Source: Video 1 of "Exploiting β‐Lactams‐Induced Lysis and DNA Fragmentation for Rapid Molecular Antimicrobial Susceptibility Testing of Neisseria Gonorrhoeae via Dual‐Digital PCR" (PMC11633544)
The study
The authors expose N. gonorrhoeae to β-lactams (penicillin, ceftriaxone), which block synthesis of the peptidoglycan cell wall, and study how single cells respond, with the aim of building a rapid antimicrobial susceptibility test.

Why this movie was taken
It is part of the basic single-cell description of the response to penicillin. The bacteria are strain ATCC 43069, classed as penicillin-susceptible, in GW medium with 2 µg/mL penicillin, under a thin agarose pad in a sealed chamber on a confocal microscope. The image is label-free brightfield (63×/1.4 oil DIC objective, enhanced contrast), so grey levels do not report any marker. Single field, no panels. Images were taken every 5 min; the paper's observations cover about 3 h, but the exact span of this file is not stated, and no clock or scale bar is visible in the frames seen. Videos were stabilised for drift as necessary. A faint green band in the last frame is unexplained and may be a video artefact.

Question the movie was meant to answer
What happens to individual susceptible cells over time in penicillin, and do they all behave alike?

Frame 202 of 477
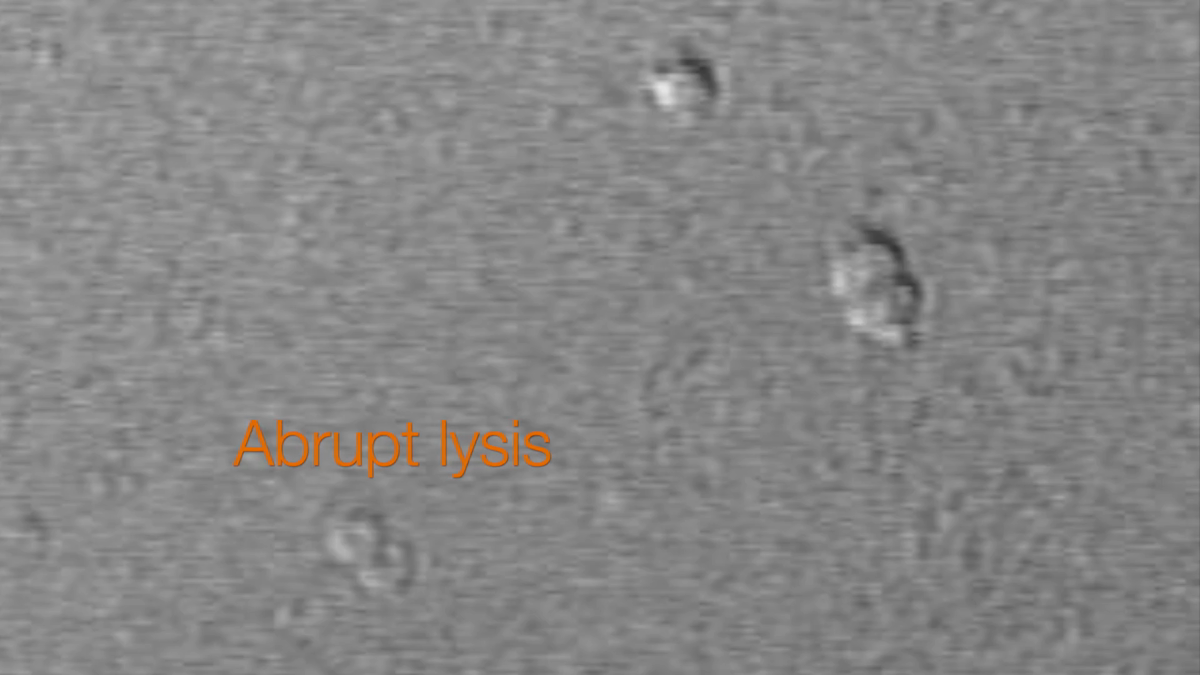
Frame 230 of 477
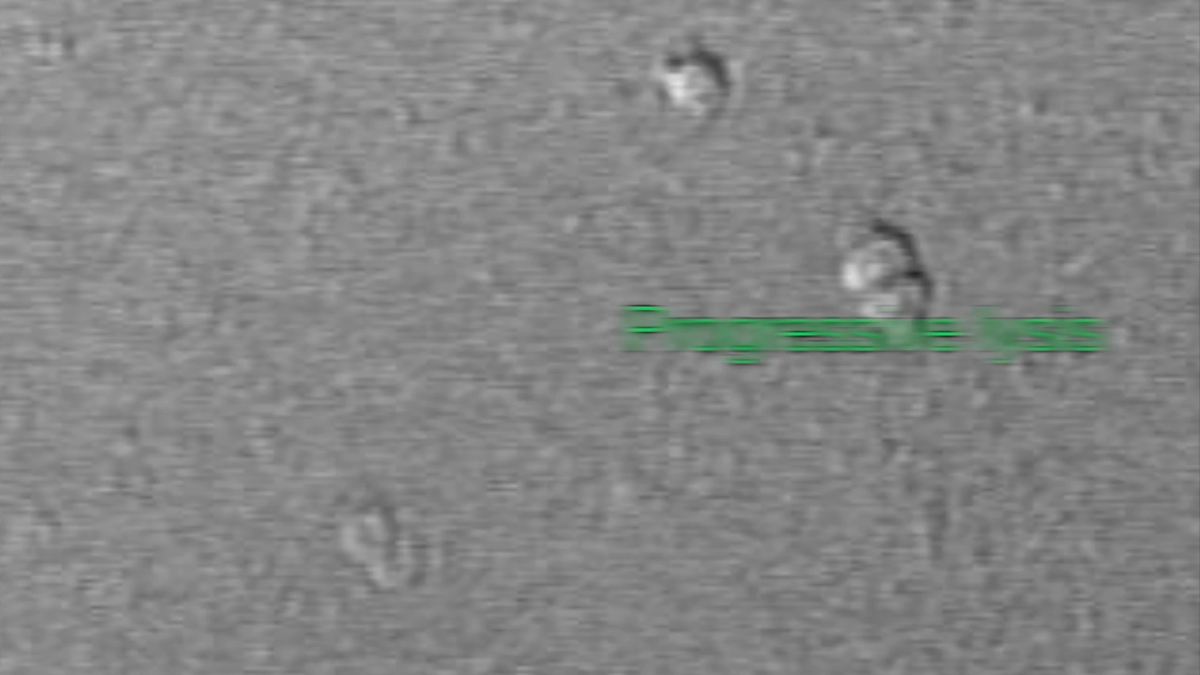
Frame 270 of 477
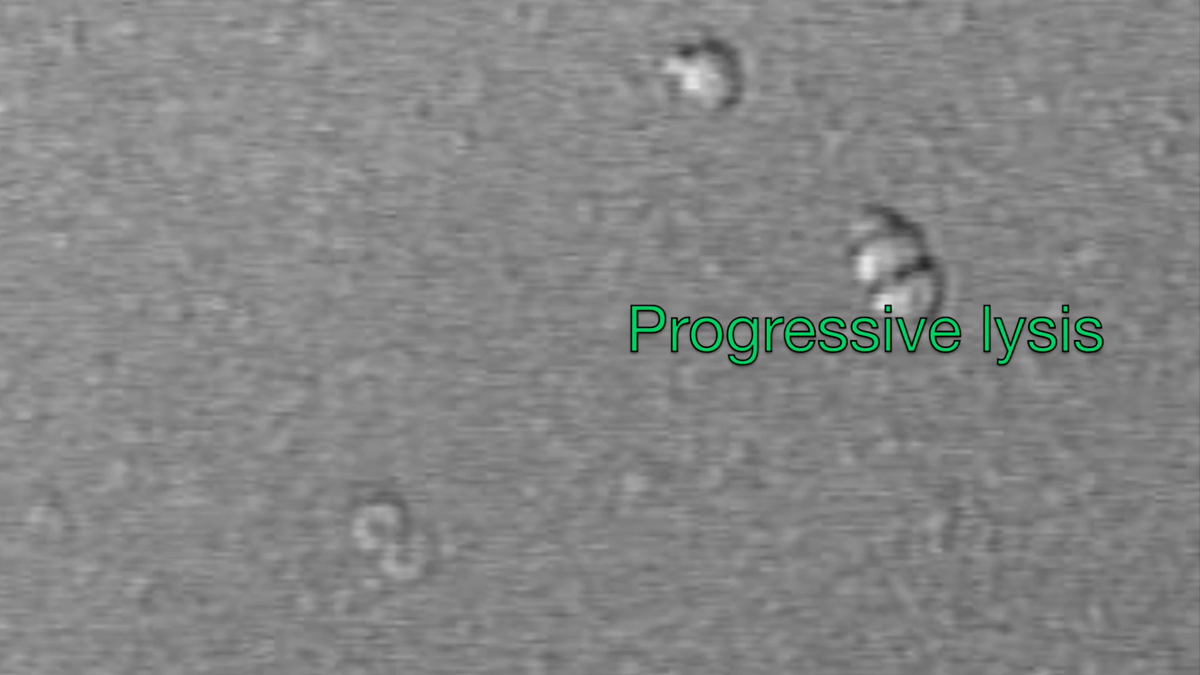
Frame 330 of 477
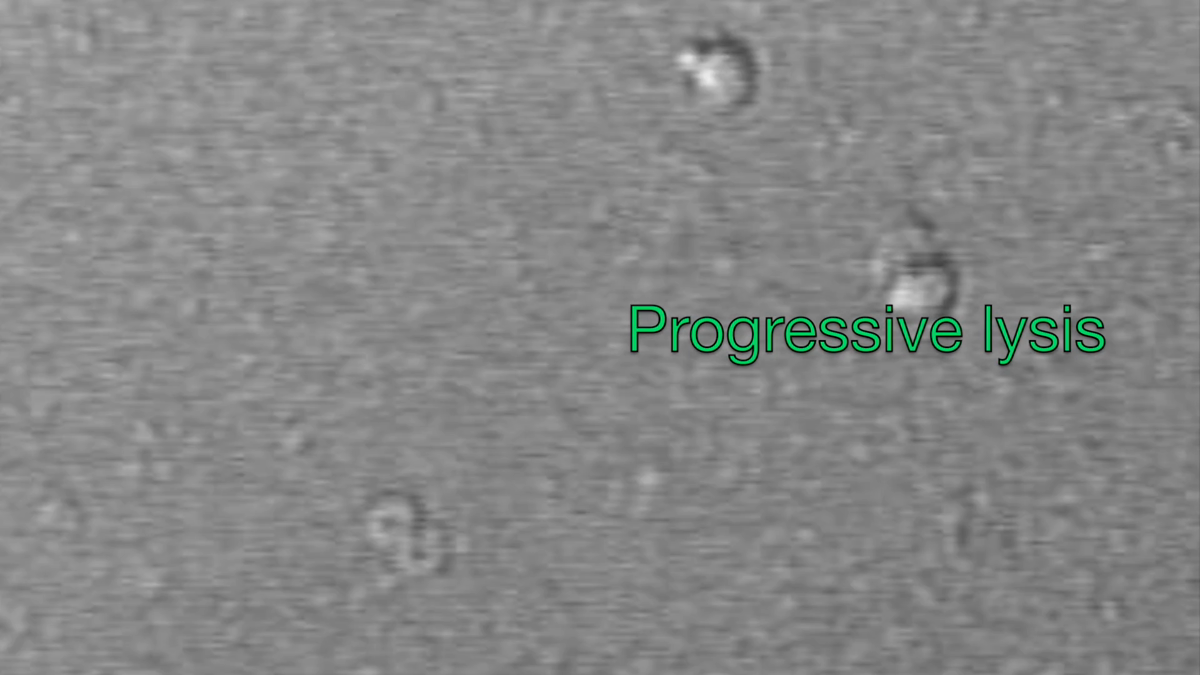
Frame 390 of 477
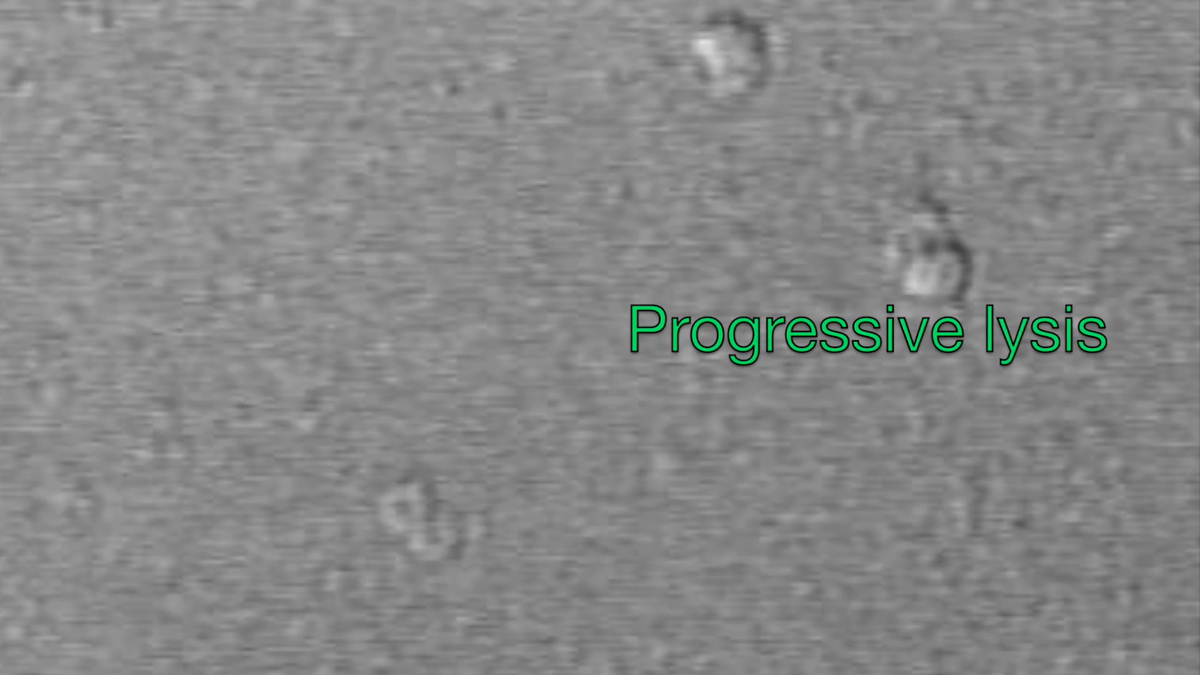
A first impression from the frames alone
Sisters share fate in one pair but not in the other. Seen: both daughters of the small pair empty in the same acquisition step. In the larger pair, which shows a full septal line, the upper daughter empties by 298-312 while its attached sister stays refractile through 475. Inference: septal closure may set the unit of lysis, with joint emptying if cytoplasm is continuous or if one breach at the shared septum opens both cells, and independent emptying after closure. If so, cell-cycle stage would shape single-cell lysis counts and bias a susceptibility test.

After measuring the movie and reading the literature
Paired gonococci burst together or one alone
Under penicillin, one attached pair of gonococci emptied both halves between two consecutive images, while in the only other pair one half emptied and its partner stayed intact to the end of the film; whether a finished dividing wall explains the difference is untested.

Gonococci live as attached pairs, so in a lysis movie it matters whether the thing that bursts is the cell or the pair. The film has two pairs. In one, both halves emptied in the same step; in the other, one half emptied and its sister remained. That observation is confirmed, with one pair of each kind.

The proposed cause, septal closure, was not tested: nothing in the film marks the septum or shared cytoplasm. The one shape proxy speaks against the simple version. In the first two images the pair that lysed jointly was more pinched (neck/width 0.84-0.90) than the pair that split (0.90-0.96), across six thresholds; later outlines of the large pair were unusable.

The file contains 48 distinct images. In the small pair both halves turn from solid to ghost between images 20 and 21; brightness above background falls from 38 to 18 and from 38 to 12. In the large pair the upper daughter falls from 25 to 6 to 1 over images 29-31 while the lower stays at 20-42 to the end, at least 18 images later. Label text hides part of that cell until the last images, and it dips to 7 once, at image 24, under the label. The single top cell's obvious lysis is picked up by the same measure.

The surviving sister implies separate compartments in the large pair. Joint emptying could mean continuous cytoplasm, a shared breach, or two sealed sisters bursting within one 4-5 min interval. For unrelated units in Figure 1C a same-bin match is expected 1.6-2.5% of the time, which favours coupling, but sisters share age and the joint pairs were chosen as illustrations. The pairs also differ in lysis type, abrupt against progressive, and this cannot be separated from septation.

The paper pictures both outcomes without comment: a pair emptying as a whole in Figure 1D, and in Figure 1B one widely separated pair losing a single daughter and another pair disappearing. The Figure 1B split pair fits closure, against the neck result here. The text search found nothing on sisters, and the supplement adds no pair images by its captions. Neither other movie has a penicillin pair lysis.

The nearest mechanism in print is lysis of S. aureus clpX cells that split before the septum closes. What remains new is a two-pair description. A single bar at 30-35 min in Figure 1C suggests, without proving, that a pair was scored as one cell.

Verdict: observation real, cause undecided, modest interest. Faster imaging of many pairs with a septum label would decide it.

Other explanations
These overlap, so the figures do not add to 100%.
1) Lysis mode, not septal stage. The joint pair is the authors' abrupt type, the split pair their progressive type. FOR: the Fig. 1D abrupt pair is also joint; the large pair changes outline long before loss. AGAINST: one pair of each here; mode may itself depend on division stage; not separable. About 35%.
2) Two closed sisters with shared age and history lysed in the same interval without coupling. FOR: the interval is 4-5 min. AGAINST: 1.6-2.5% chance match for unrelated units, though not a sister null. About 25%.
3) One closed daughter's burst damages its neighbour. FOR: contact. AGAINST: the sister survives in 1 of 1 split pairs here, and neighbours of the autolysed cell survive untreated. About 10%.
4) Focus, drift, label or repeated-frame artefact. AGAINST: checks. Under 3%.

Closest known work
NEAREST, opened in passages: PMC6760813. S. aureus clpX mutants lyse while splitting with an incomplete septum and undivided cytoplasm. Same: an unfinished septum as the lysis site of a dividing coccus. Differs: Gram-positive mutant; oxacillin prevents rather than causes it; no sister lysis times in the passages read.
PMC11633544 (source, opened): both outcomes pictured, no pair-level analysis.
PMC11798529 (opened in passages): gonococcal autolysis, proposes that a dying member of a diplococcus benefits its relative; buffer, turbidity and TEM, no live pair fates in the passages read.
PMC8372035 (opened; searched for sister, daughter, septum, compartment, only reference-list hits): single-cell β-lactam lysis.
PMC10333910 (not opened, abstract only): lysis probability rises with filamentation.
LEFT AS NEW: only the description that, in penicillin-treated gonococci, attached sisters can empty in the same step (1 pair) or at least 18 images apart (1 pair). Searches covered openly licensed titles and abstracts only.

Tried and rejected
A first disc placement drifted off the large pair's upper cell and overlapped its sister; it was recentred by hand offset. Image tracking on the large pair locked on to the static label and was replaced. The neck ratio of the large pair after image 2 was rejected: from image 3 on its outline breaks into the cell body or fails. The untreated film is not a clean sister-pair control. The chance-match estimate uses bar times read by eye and unrelated units, so it is a guide, not a significance test.

